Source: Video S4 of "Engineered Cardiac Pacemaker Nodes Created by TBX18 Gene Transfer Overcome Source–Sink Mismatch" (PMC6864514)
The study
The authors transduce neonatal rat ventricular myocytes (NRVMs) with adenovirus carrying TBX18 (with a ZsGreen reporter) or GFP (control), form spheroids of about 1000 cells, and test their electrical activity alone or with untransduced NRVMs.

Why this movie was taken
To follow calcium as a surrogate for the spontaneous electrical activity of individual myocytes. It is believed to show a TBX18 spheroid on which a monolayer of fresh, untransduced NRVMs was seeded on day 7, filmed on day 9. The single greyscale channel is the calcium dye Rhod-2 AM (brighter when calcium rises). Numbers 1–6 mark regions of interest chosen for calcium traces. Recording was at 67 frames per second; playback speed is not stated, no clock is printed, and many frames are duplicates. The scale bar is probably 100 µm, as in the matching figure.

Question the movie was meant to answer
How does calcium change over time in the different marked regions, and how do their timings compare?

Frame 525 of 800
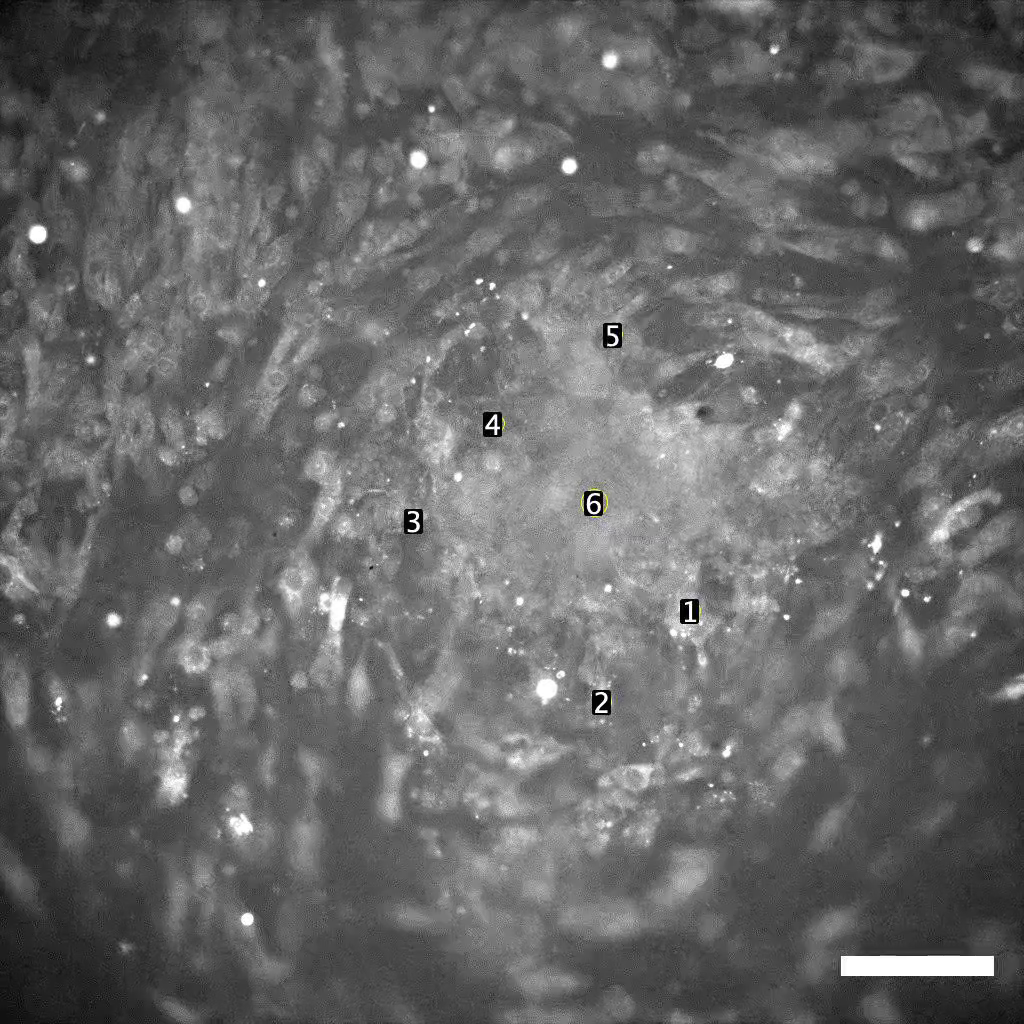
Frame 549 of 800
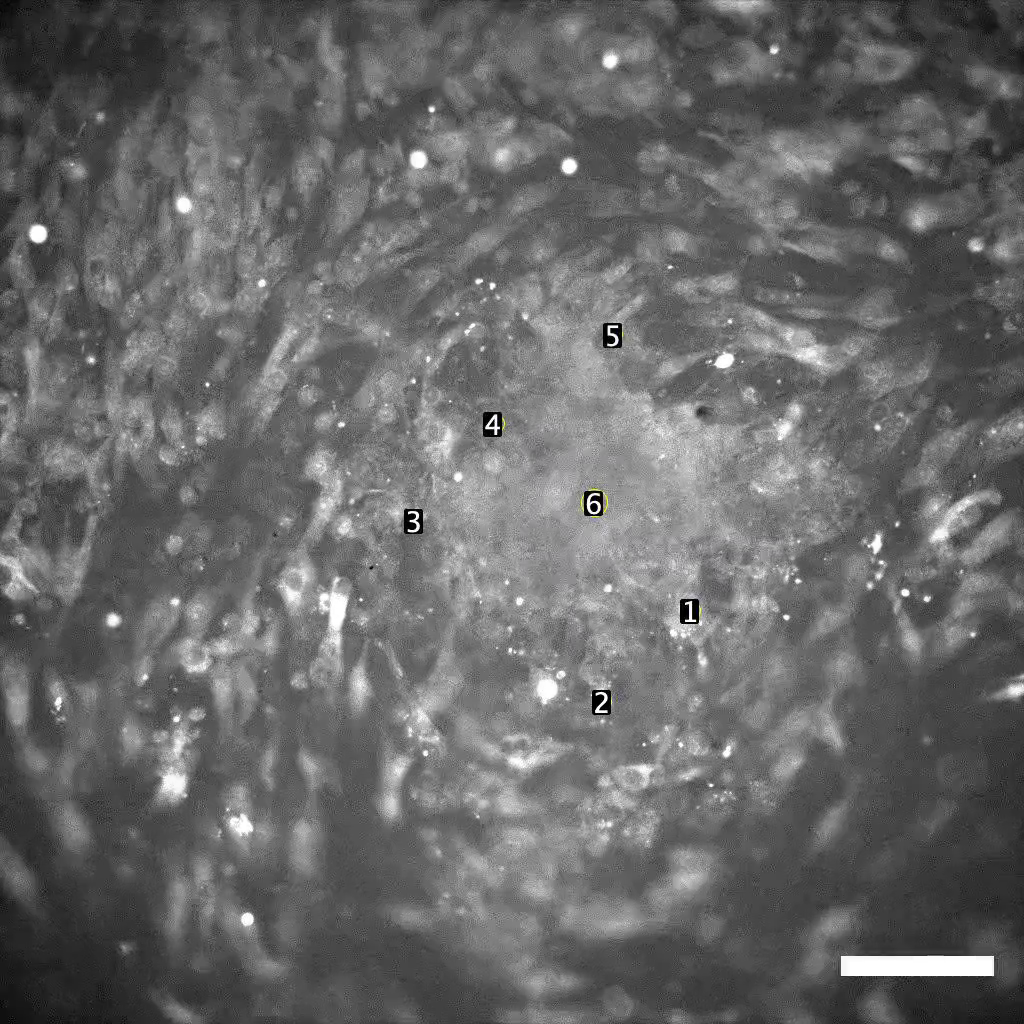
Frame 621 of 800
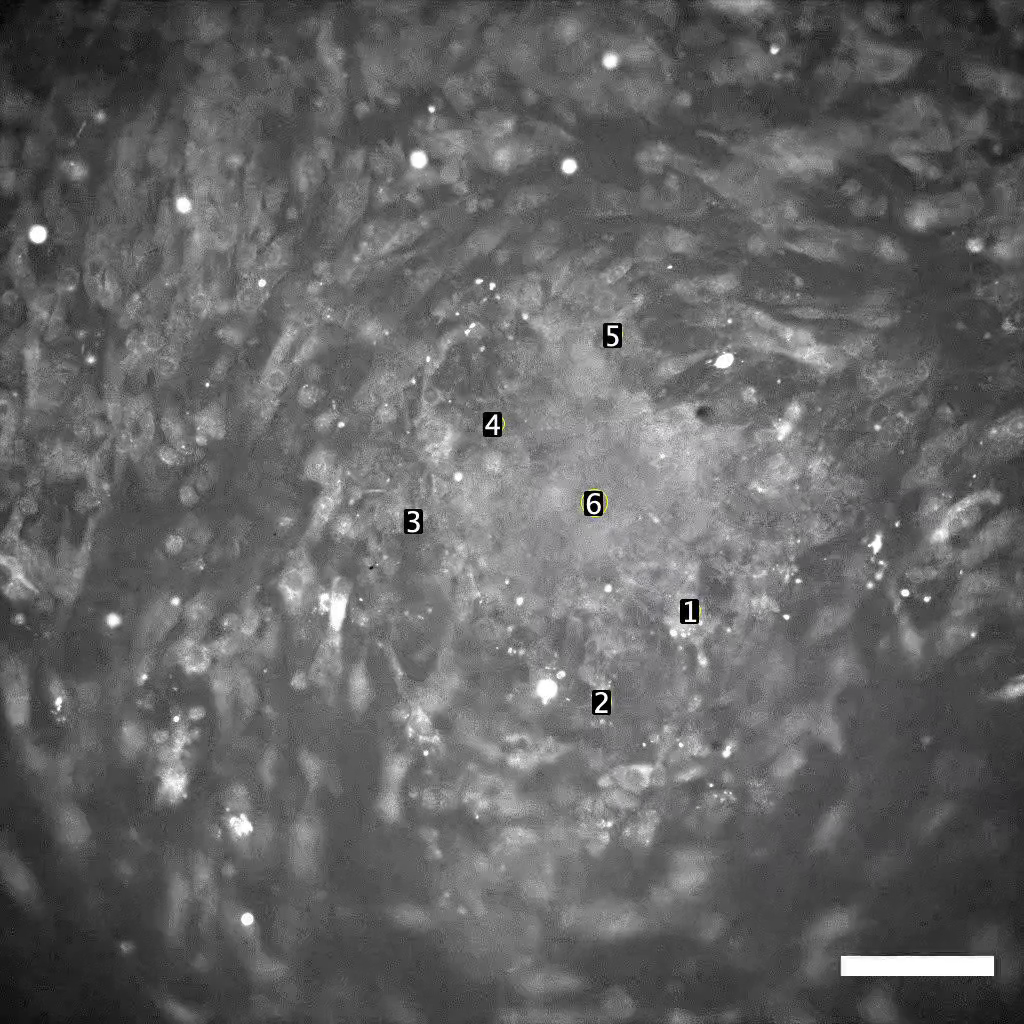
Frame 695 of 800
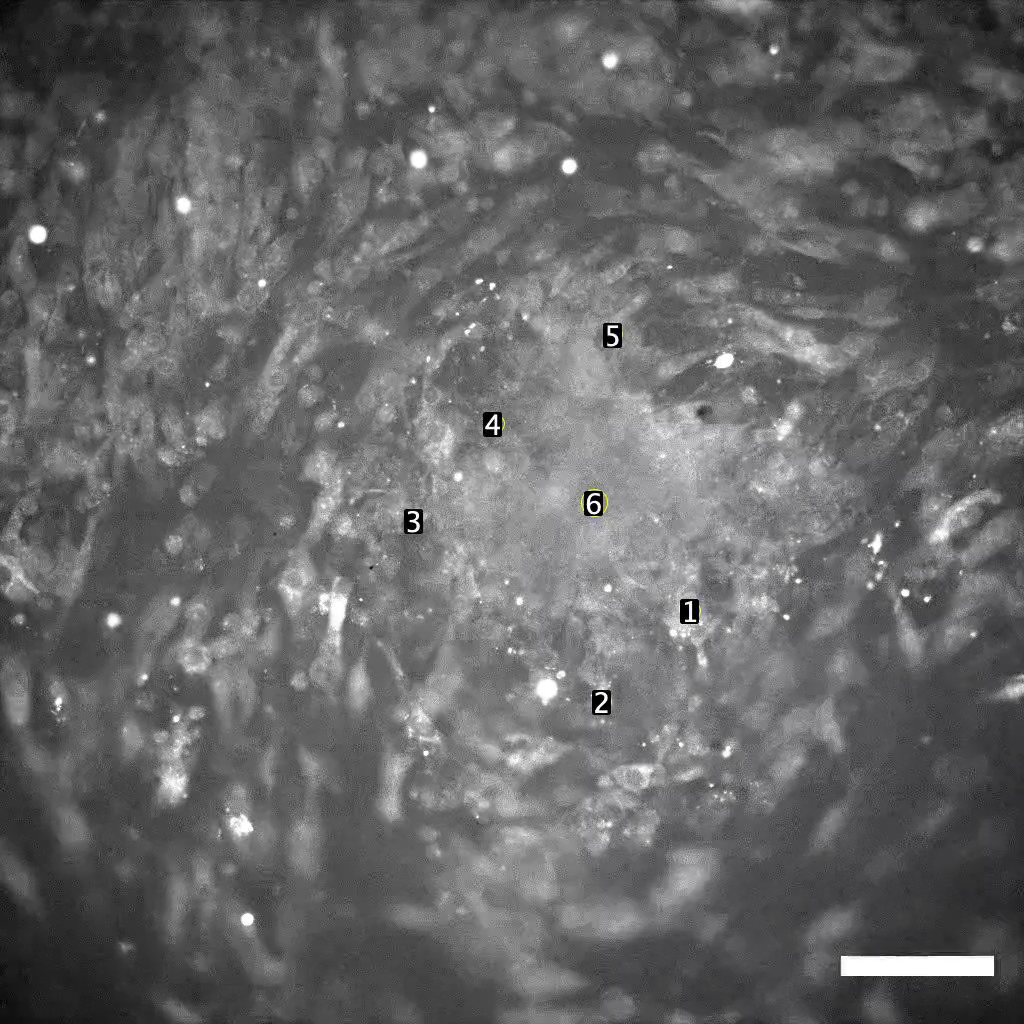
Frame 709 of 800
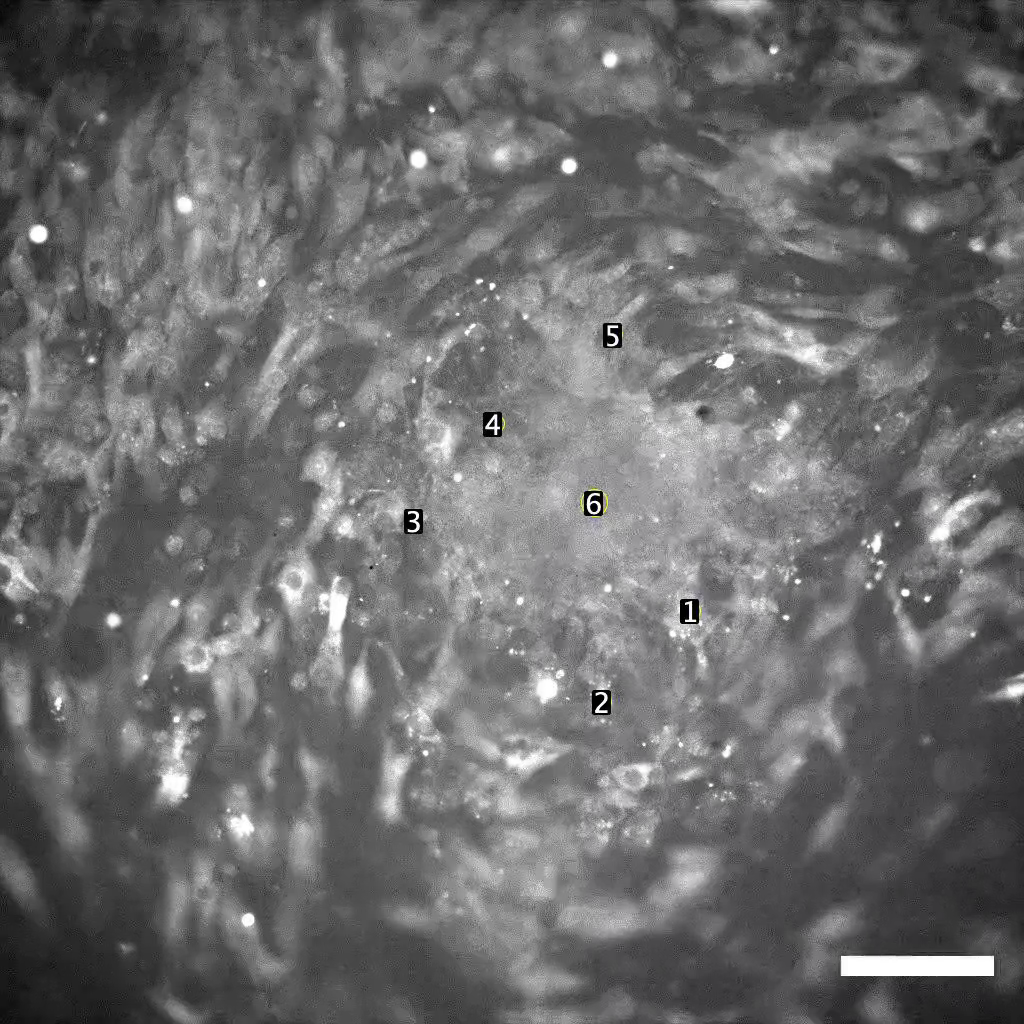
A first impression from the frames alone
A slow calcium ramp precedes only the last two beats. Measured in the notes: Rhod-2 climbs for about 20-25 file frames before beat 5 (frames 505-525, reaching 39% of the coming peak at region 1) and before beat 6 (about 670-693, reaching 24%). No ramp precedes beats 1-4. In sinoatrial cells late-diastolic local calcium release is known to drive inward sodium-calcium exchange current. Here the foot covers many cells, so it could be a multicellular diastolic rise, a subthreshold depolarisation shared through gap junctions, or light from a hidden group of cells. It appears only with the long gaps and the new direction, which suggests a different way of starting the beat. The first ramp starts soon after a change in video noise near frames 501-502; the second does not follow so closely on such a change, so encoding alone is a poor explanation.

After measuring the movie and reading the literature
Slow calcium rise before two spheroid-led beats
In one dish of heart cells containing a TBX18-engineered pacemaker spheroid, calcium creeps up over many cells for about a quarter of a second before the last two of six beats, the only two that appear to start in the spheroid (clearly in one, weakly in the other).

Not testable here: voltage, drugs, raw frames, and a second TBX18 coculture. One result is also unfavourable: the GFP spheroid alone leads the visible cells in seven of seven beats with no field-wide ramp. The claim is therefore limited to two beats of one movie.

Tissue driven from elsewhere rises sharply from a flat baseline; tissue that starts a beat often approaches threshold slowly. The six transients here match the sphTBX18-co traces of Fig 4i in time, so the file is the TBX18 coculture. Before beats 1-4 the baseline is flat: at most 3 of 198 tiles rise. Before beats 5 and 6, 106 and 79 tiles rise, for about 0.2-0.3 s, reaching about 11% of the coming peak in the spheroid and 5-6% in the left sheet before the last low frame. The slope is four times larger than at any other diastolic time. The first reader was right about the beats; the core, however, is not weak once normalised, and the percentage at region 1 depends on the frame used.

It looks like calcium. The pattern follows cells, even inside the left sheet alone, repeats between the two beats (r=0.71), and does not follow image gradients. Saturated bodies do step up by about one grey level after the keyframe at 501, so encoding may add to the start of the first ramp; they stay flat in the second.

The ramp goes with a change of origin. In beats 2 and 4 the spheroid fires last, and beat 3 enters at the top left. In beat 6 the spheroid leads by 6-11 ms even after the ramp is removed; in beat 5 by only 2-5 ms, which is weak at this sampling. An outside driver pausing and the spheroid area escaping is the simplest reading, and it is inferred. Longer gaps alone are an unlikely cause, since the GFP coculture has longer gaps and no ramp in four beats, but gap, time and origin change together in this movie. Chance summing of asynchronous cells is weakened, not excluded: quiet pixels ramp nearly as much as noisy ones. The same ramp shape in all regions fits electrical sharing better than a slow wave. The ionic mechanism, including sodium-calcium exchange, is untested.

The paper counts source-led beats in other cocultures (Figs 5-6) but I found no description of this foot. Subthreshold calcium before the beat is established in the sinoatrial node. This is a new case of a known kind. Decisive next steps are the raw recordings, more spheroid-led beats, GFP spheroid-led beats in coculture, and simultaneous voltage.

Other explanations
1. Encoding (5%). For: a keyframe at 501 and a noise change at 641 precede the ramps; saturated bodies step up by about 1 grey level around the beat 5 ramp and by 1.45 in its last frame. Against: keyframe 751 gives a fall; saturated bodies stay flat (0.15-0.3) in the beat 6 ramp; dark areas mostly fall. 
2. Movement or focus (3%). Shift at most 0.08 pixel, no gradient correlation; labels could hold the shift estimate down.
3. Long gap or late time in the recording (15%). For: both ramps follow the two longest measured gaps, as amplitude falls. Against: GFP coculture, longer gaps, same fall in amplitude, 0 of 4; different cells, so not decisive.
4. Chance build-up of asynchronous spheroid cells (10-15%). For: flickering sites exist (Fig 4i) and noisy pixels ramp slightly more (0.169 vs 0.152; 0.155 vs 0.128). Against: the quiet half ramps nearly as much, and the left sheet ramps too.
5. Stray or out-of-focus light from the spheroid (10%). Against: ramp follows cell structure inside the left, top and right sheets separately, with intercepts at or below zero. Cannot be excluded within the thick spheroid.
6. Slow travelling wave (5%). Against: same normalised shape and onset in all regions.
7. A starting site next to, under or just outside the lower right of the spheroid, in naive cells (20%, a variant of the main reading). No reporter channel, so transduced and naive cells cannot be told apart.

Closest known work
PMC10150214 (opened, passages; nearest paper opened besides the source): review of the sinoatrial node; local calcium releases within and among cells synchronise into the impulse. Same: multicellular subthreshold calcium before a beat. Differs: native node. Left as new: a field-wide foot in an engineered TBX18-NRVM coculture, in 2 beats.
PMC6864514 (opened): same movie; origin counts in other preparations, not the foot.
PMC9665107 (tried, not in the open collection): Bychkov 2020, local calcium signals in node tissue; probably the nearest primary result.
PMC6121616 (abstract only): rabbit node cells, rhythmic late-diastolic releases; ventricular cells small and random.
PMC9780451 (abstract only): model of collective firing from subthreshold cells.
PMC9408910 (opened for terms): AAV TBX18 in NRVMs; the only passage returned concerns HCN.
PMC7751866 (opened for terms): no match for late diastolic calcium elevation.
Memory leads, not tested: Joung 2009 (late diastolic calcium elevation at the leading site), Kapoor 2013 (calcium releases in TBX18 cells).

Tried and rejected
Encoding, movement, baseline fluctuation, stray light, travelling wave and asynchronous flicker were tested. Automatic baselines for beats 2-3 fell in the previous decay and gave false negative feet; fixed windows replaced them. The first half-peak map could be biased by the ramp itself, so origin was re-timed with the ramp removed: the lead survives in beat 6 and shrinks to a weak one in beat 5. The idea that any locally led beat has a ramp is not supported by s001. All ten literature searches were used.

